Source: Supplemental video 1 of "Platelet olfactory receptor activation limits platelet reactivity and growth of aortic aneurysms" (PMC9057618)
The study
The authors study platelets in abdominal aortic aneurysm, asking how disturbed blood flow affects them and what the olfactory receptor OR2L13 does in platelets. One compound they test is (-) carvone, a spearmint terpene, as a candidate OR2L13 ligand.

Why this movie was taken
It belongs to a microfluidic flow assay on whole blood from healthy people. Blood loaded with calcein green (green fluorescence) was treated for 30 minutes with vehicle (0.25% DMSO) or (-) carvone (300 µM), then perfused through a collagen I-coated channel at 40 dyn/cm2. The supplement describes a vehicle and a carvone movie (S1A-B); from file order this is probably the vehicle one, but no label confirms it. Single panel, 20x objective; described as confocal imaging. The supplement states one measurement every 6 s for 180 s; the file has about 33 distinct frames, so the frame timing is approximate. No clock or scale bar is visible; flow direction is not stated.

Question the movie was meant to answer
How does the green-labelled material on the collagen surface behave over time under flow in this treatment condition?

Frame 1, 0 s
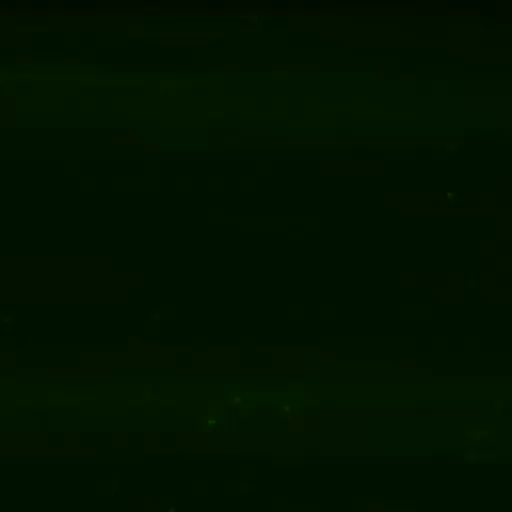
The system is whole human blood meeting collagen I, a stand-in for an injured artery wall with its endothelium gone. Calcein is retained in living cells whose esterases have processed it, so it can mark leukocytes as well as platelets; adherent platelets are the expected main signal here. In other work at arterial shear, von Willebrand factor from plasma binds the collagen and catches platelets through GPIb. GPVI then signals from the collagen, integrin α2β1 firms up the grip, and released ADP and thromboxane activate αIIbβ3, so that later platelets stick to earlier ones and a thrombus grows. Flow at 40 dyn/cm2 delivers cells and also pulls on every bond. The experiment asks whether a candidate OR2L13 ligand shifts that balance; this is probably the vehicle run, showing the untreated response.

At this moment the collagen is almost bare. Only about a dozen small, separate calcein spots are visible, several of them clustered near one of two faint lengthwise bands, and their size suggests single platelets or very small groups, either just captured or passing. No aggregate has formed. The bands probably reflect diffuse signal from cells in the stream or uneven background, since they appear only after strong brightening and compression blurs their detail.

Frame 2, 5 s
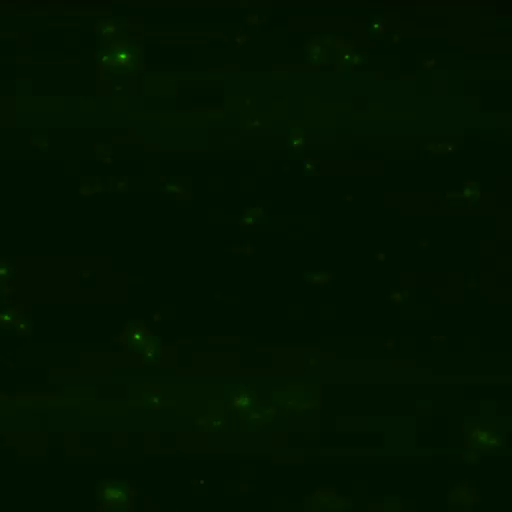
Platelets are now being captured across the collagen, which fits the first, tethering stage of adhesion. The dozen or so calcein spots have become roughly thirty or more, scattered as separate sites, although compression of the very dim first frame may have hidden some faint cells. Few of the sharpest original spots have kept their exact place. Two in the lower band are matched by spots a short step farther along the same direction, and others have gone, so the first contacts were probably sliding or brief. Sliding is what short-lived GPIb–von Willebrand factor bonds would allow before integrin α2β1 or αIIbβ3 stops a cell, but new arrivals beside lost cells would look the same.

Some sites are pairs or broader, hazy patches, one of them at a previously faint spot. These could be the first platelet-on-platelet recruitment, though a leukocyte or out-of-focus cell would look similar. Faint elongated signals may be cells moving or rolling during the exposure. Most of the collagen remains uncovered, and no large thrombus has formed.

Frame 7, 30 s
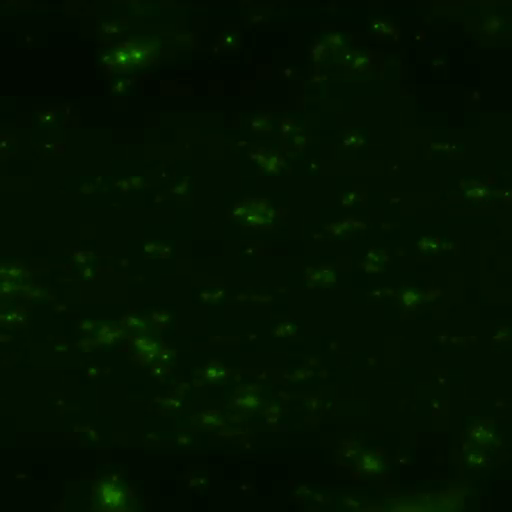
Platelets are moving from scattered tethering to aggregation. By 30 s new attachment sites keep appearing on bare collagen, so distinct spots are about four times as many as at 5 s, while many sites that held one or two calcein-bright cells have become clusters. In the mid-field, a small spot has widened into a multi-cell patch, and the haze near the lower edge is now a bright, compact mass. Growth at sites that stayed put supports the earlier guess of platelet-on-platelet recruitment, probably through released ADP and thromboxane activating αIIbβ3, which binds fibrinogen and von Willebrand factor.

Attachment is still reversible: the brightest cell of a lower-left pair was gone by 10 s, while its neighbour stayed and became part of a growing cluster. Another cell near the top was present at 20 s and absent at 25 s. Many clusters are elongated along one shared axis, probably that of flow. Most small position changes, and most cluster extension after 15 s, are toward the same end of that axis, which is therefore probably downstream. Clusters remain separated by wide uncovered collagen.

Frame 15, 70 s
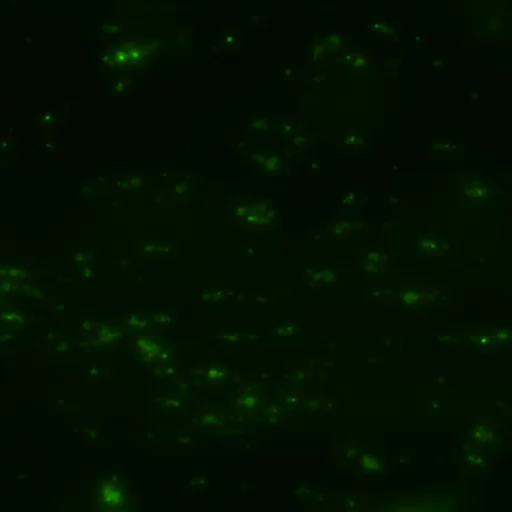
Capture and loss carry on briefly and then stop together across the whole field, so this stretch says little about how firmly the thrombi hold. By 35 s a bright cell appears in a faint row at the right edge, a small spot beside a right-hand cluster is gone, and one lower-left spot is replaced by an equally bright one slightly farther along the shared axis, as if a platelet slid.

From 35 to 70 s roughly 150 spots stay as they were. Earlier 5 s steps each brought about 25 to 40 new spots and up to a dozen losses; these bring none to three new ones, mostly faint, with almost no loss. A compact spot in the lower middle at 55 s may be a captured platelet.

Firm binding through integrins α2β1 and αIIbβ3 could keep thrombi in place, but it would not stop flowing blood from delivering new cells. Bleaching would dim attached platelets without hiding bright arrivals. The simplest reading is that the recording repeats images here; a pause in blood delivery is possible, and a biological plateau is less likely. Much of the collagen still carries no visible cells.

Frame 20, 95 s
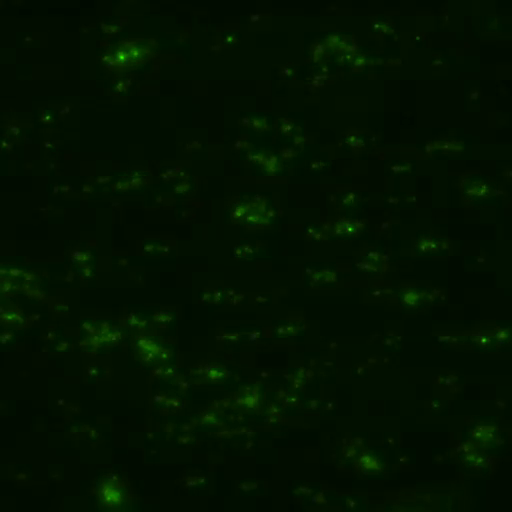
The thrombi are growing again, both by enlargement at established sites and by fresh capture on nearby collagen. The field is still unchanged at 75 s; a very bright cell then lands in a cluster to the right of the large mid-field aggregate at 80 s and stays. From 85 s each 5 s step brings about 10 to 25 new spots and almost no losses. Growth restarts without a jump, so nothing accumulated unseen during the still stretch. Repeated images or paused blood delivery would both fit, and no biological lull is needed.

Below the aggregate, a lone cell gains a neighbour by 85 s and becomes a small row of several by 90 s. The aggregate itself brightens along one edge from 90 s, and a new group forms beside the cluster that caught the bright cell by 85 s.

Neighbouring thrombi are also starting to join: the arched cluster near the top fills toward its neighbour, and the gap narrows between two at the lower right. Attached platelets probably make nearby capture likelier through released ADP and thromboxane and αIIbβ3-bound ligand, although bound von Willebrand factor on collagen fibres could also favour these spots. No established cluster is clearly lost, so gain outpaces detachment. Compression may make some faint additions look abrupt.

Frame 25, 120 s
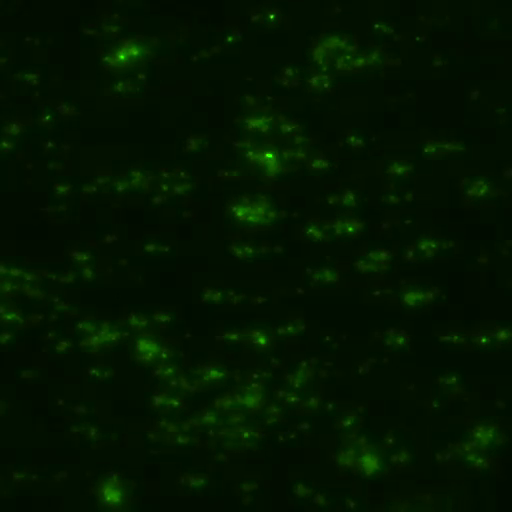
Accumulation continues and is now mostly filling in: platelets are building on and beside existing thrombi faster than they detach. The large mid-field aggregate fills its dimmer interior and spreads slightly, the arched cluster near the top extends a tail by 115 s, and the compact cluster at right lengthens over the same period. In the lower middle, separate spots are becoming a patchy network. This supports the earlier idea that attached platelets make nearby capture likelier, probably through ADP, thromboxane and activated αIIbβ3.

Several thrombi lengthen along the shared axis more than across it, as expected if flow carries cells along the surface and limits sideways growth, though aligned collagen could do the same. Fresh capture also persists. A bright cell lands near the top by 100 s, creeps a short way mainly along the axis until about 110 s, then stops. This looks like a tether slipping under flow before integrins arrest it, and it moved toward the end from which the arched cluster's tail grows. Another cell joins a lower-middle row by 115 s. A very bright cell in an upper-middle cluster appears only at 120 s, so its attachment is unproven. Considerable collagen remains open.

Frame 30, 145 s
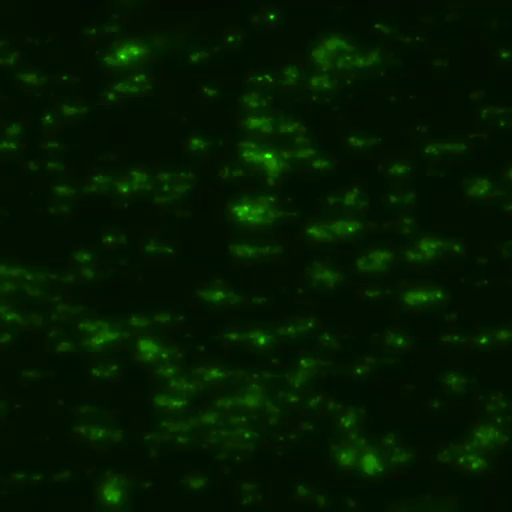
Thrombi are consolidating: platelets are filling the gaps within and between neighbouring clusters, so separate groups become continuous. Below the large mid-field aggregate, a row of separate spots becomes an unbroken strip by about 135 s, and the two clusters to the aggregate's right have joined by 140 s. This is what platelet-on-platelet bonding, probably through αIIbβ3, would produce. Individual cells blur together in many clusters, through tight packing, growth out of the focal plane, or both.

The aggregate and the elongated cluster at right have both extended from the same end, hinting that this is the downstream side, where slower flow may help platelets settle; flow direction remains unconfirmed.

The very bright cell first seen at 120 s stays through 145 s, so it was firmly attached. Fresh capture continues too: a short row appears near the top at 140 s and persists. No large thrombus breaks away, and open collagen remains, so accumulation has not visibly saturated.

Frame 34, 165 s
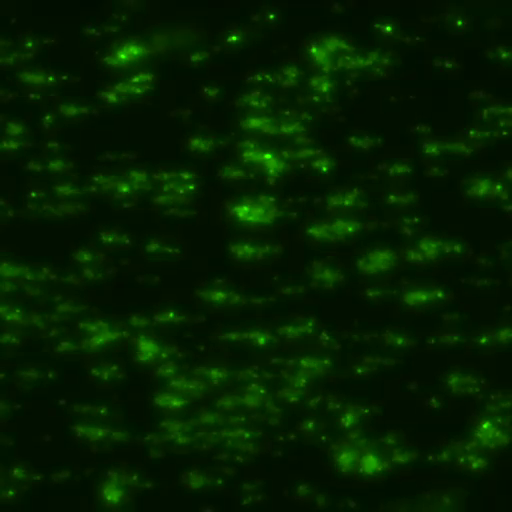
The thrombi are still accumulating, now with an especially clear run of single-cell captures. Very bright cells settle into existing clusters by 150 s, one in the left mid-field and one beside the upper-middle group, and both hold to 165 s. Another attaches near the upper right by 160 s. These may be heavily loaded platelets or leukocytes joining the platelet mass.

Not every contact lasts: a row of three bright spots near the upper left at 155 s is reduced to one by 160 s, as expected if weak tethers break under flow before integrins secure them.

Consolidation also continues. Two upper-middle clusters merge by 160 s, and the oval thrombus right of centre fills its dimmer interior. Several clusters, including the arched one, lengthen at the same end as before, modestly supporting the downstream guess. No large thrombus is lost. Broad brightening fits thickening, though compression may exaggerate it, and open collagen remains, so there is no clear plateau.

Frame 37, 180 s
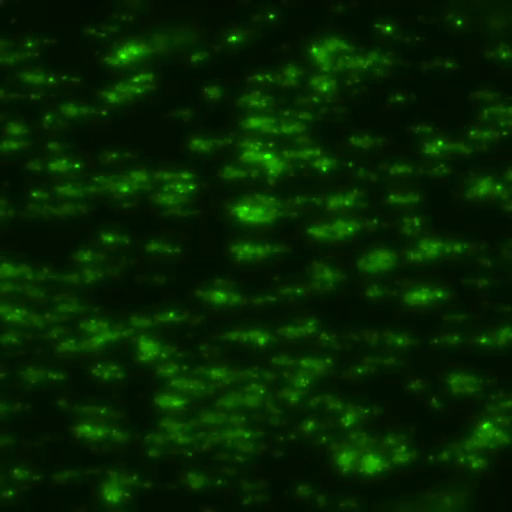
Platelets are still being captured and thrombi are still growing as the stated 180 s measurement ends, with no visible plateau. In nearly bare collagen at the upper right, faint spots at 165 s become a small persistent group by 170-175 s. Further down on that side, another group fills out by 175 s, so collagen remains able to start new thrombi. A very bright cell joins a left mid-field cluster by 175 s and stays; one at the upper right appears only at 180 s, so its attachment is unproven.

Bridging continues: cells collect between the large mid-field aggregate and its right neighbour. The cluster below the aggregate lengthens, and a spot settles off its elongated neighbour, both at the previously favoured end, again fitting sheltered downstream capture. No large thrombus is lost.

Overall, sparse tethering has become dense, stable aggregation, probably sustained by ADP, thromboxane and αIIbβ3. This run alone cannot show an OR2L13 effect; that needs the paired condition.

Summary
Platelets in flowing blood recognise exposed collagen as injury. In other work at arterial shear, von Willebrand factor and GPIb slow and catch them [PMC6915499], GPVI activates them, integrins secure them, and ADP, thromboxane and αIIbβ3 recruit more. Calcein shows only where loaded cells accumulate, so these molecular steps are inferred.

At 0 s about a dozen calcein-bright cells lay on nearly bare collagen. By 5 s roughly thirty or more sites were visible, and by 30 s many had become clusters, although some single cells slid or detached. From about 35 to 75 s capture and loss stopped together across the field, probably because the recording repeats images, though paused blood delivery is possible. From 80 s growth resumed without a jump, through enlargement of old sites and fresh capture beside them. From 120 to 165 s cells filled gaps, neighbouring clusters joined, and many thrombi lengthened along one shared axis. At 180 s thrombi were dense and still growing, with new sites on open collagen. Small spots were lost, but no large thrombus visibly broke away. Times are approximate, and less certain if images are repeated.

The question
In this condition, calcein-labelled cells, expected to be mainly platelets, accumulate progressively on collagen at 40 dyn/cm2. They change from sparse spots (0 s) to separate clusters (30 s), then to larger and partly joined thrombi (145 s) that still show no plateau at 180 s. Gain outpaces detachment wherever the field changes, and the stretch from 35 to 75 s should not be read as a plateau.

The movie answers the descriptive question clearly for this one field, but only partly in quantity: dimness, compression, loss of focus and uncertain timing limit measurement of thrombus mass. It does not show whether carvone or OR2L13 alters adhesion. The vehicle label is unconfirmed, and the file deposited as the second video carries this same recording, so a true paired movie and donor replicates are needed.

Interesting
Accumulation sped up late. Calcein signal above background roughly doubled from 85 to 120 s and nearly quadrupled from 120 to 180 s, while an isolated bright cell stayed constant from 135 to 180 s, so a change in display gain does not explain it. Feedback through ADP and thromboxane could drive it, as could rising cell delivery; out-of-focus haze may exaggerate it. Confidence is moderate. Calibrated z-stacks with P2Y12 blockade or aspirin would test this.

Several thrombi, including the arched cluster and the mid-field aggregate, repeatedly extended from the same end. Across the field, about three times as many clusters lengthened more at that end as at the other between 120 and 145 s, and cells that shifted mostly moved that way. That end is therefore probably downstream. Platelets may settle there in slower flow, or follow aligned collagen. The shared polarity is fairly sure and its cause is not. Recording flow direction, reversing flow, imaging the collagen and tracking beads would separate these.

Very bright single cells joined existing clusters from 80 s onward, and several stayed. They could be heavily loaded platelets, or leukocytes binding platelet P-selectin through PSGL-1. Some isolated bright cells are little wider than the smallest dim spots, and in similar collagen assays leukocytes hardly adhered to thrombi unless flow was briefly disturbed [PMC10443630], so platelets are somewhat favoured; a real pause in flow would weaken that argument. The stable attachment is fairly sure, but the identity is unknown. CD45 and CD41 co-labelling with P-selectin blockade would test it.

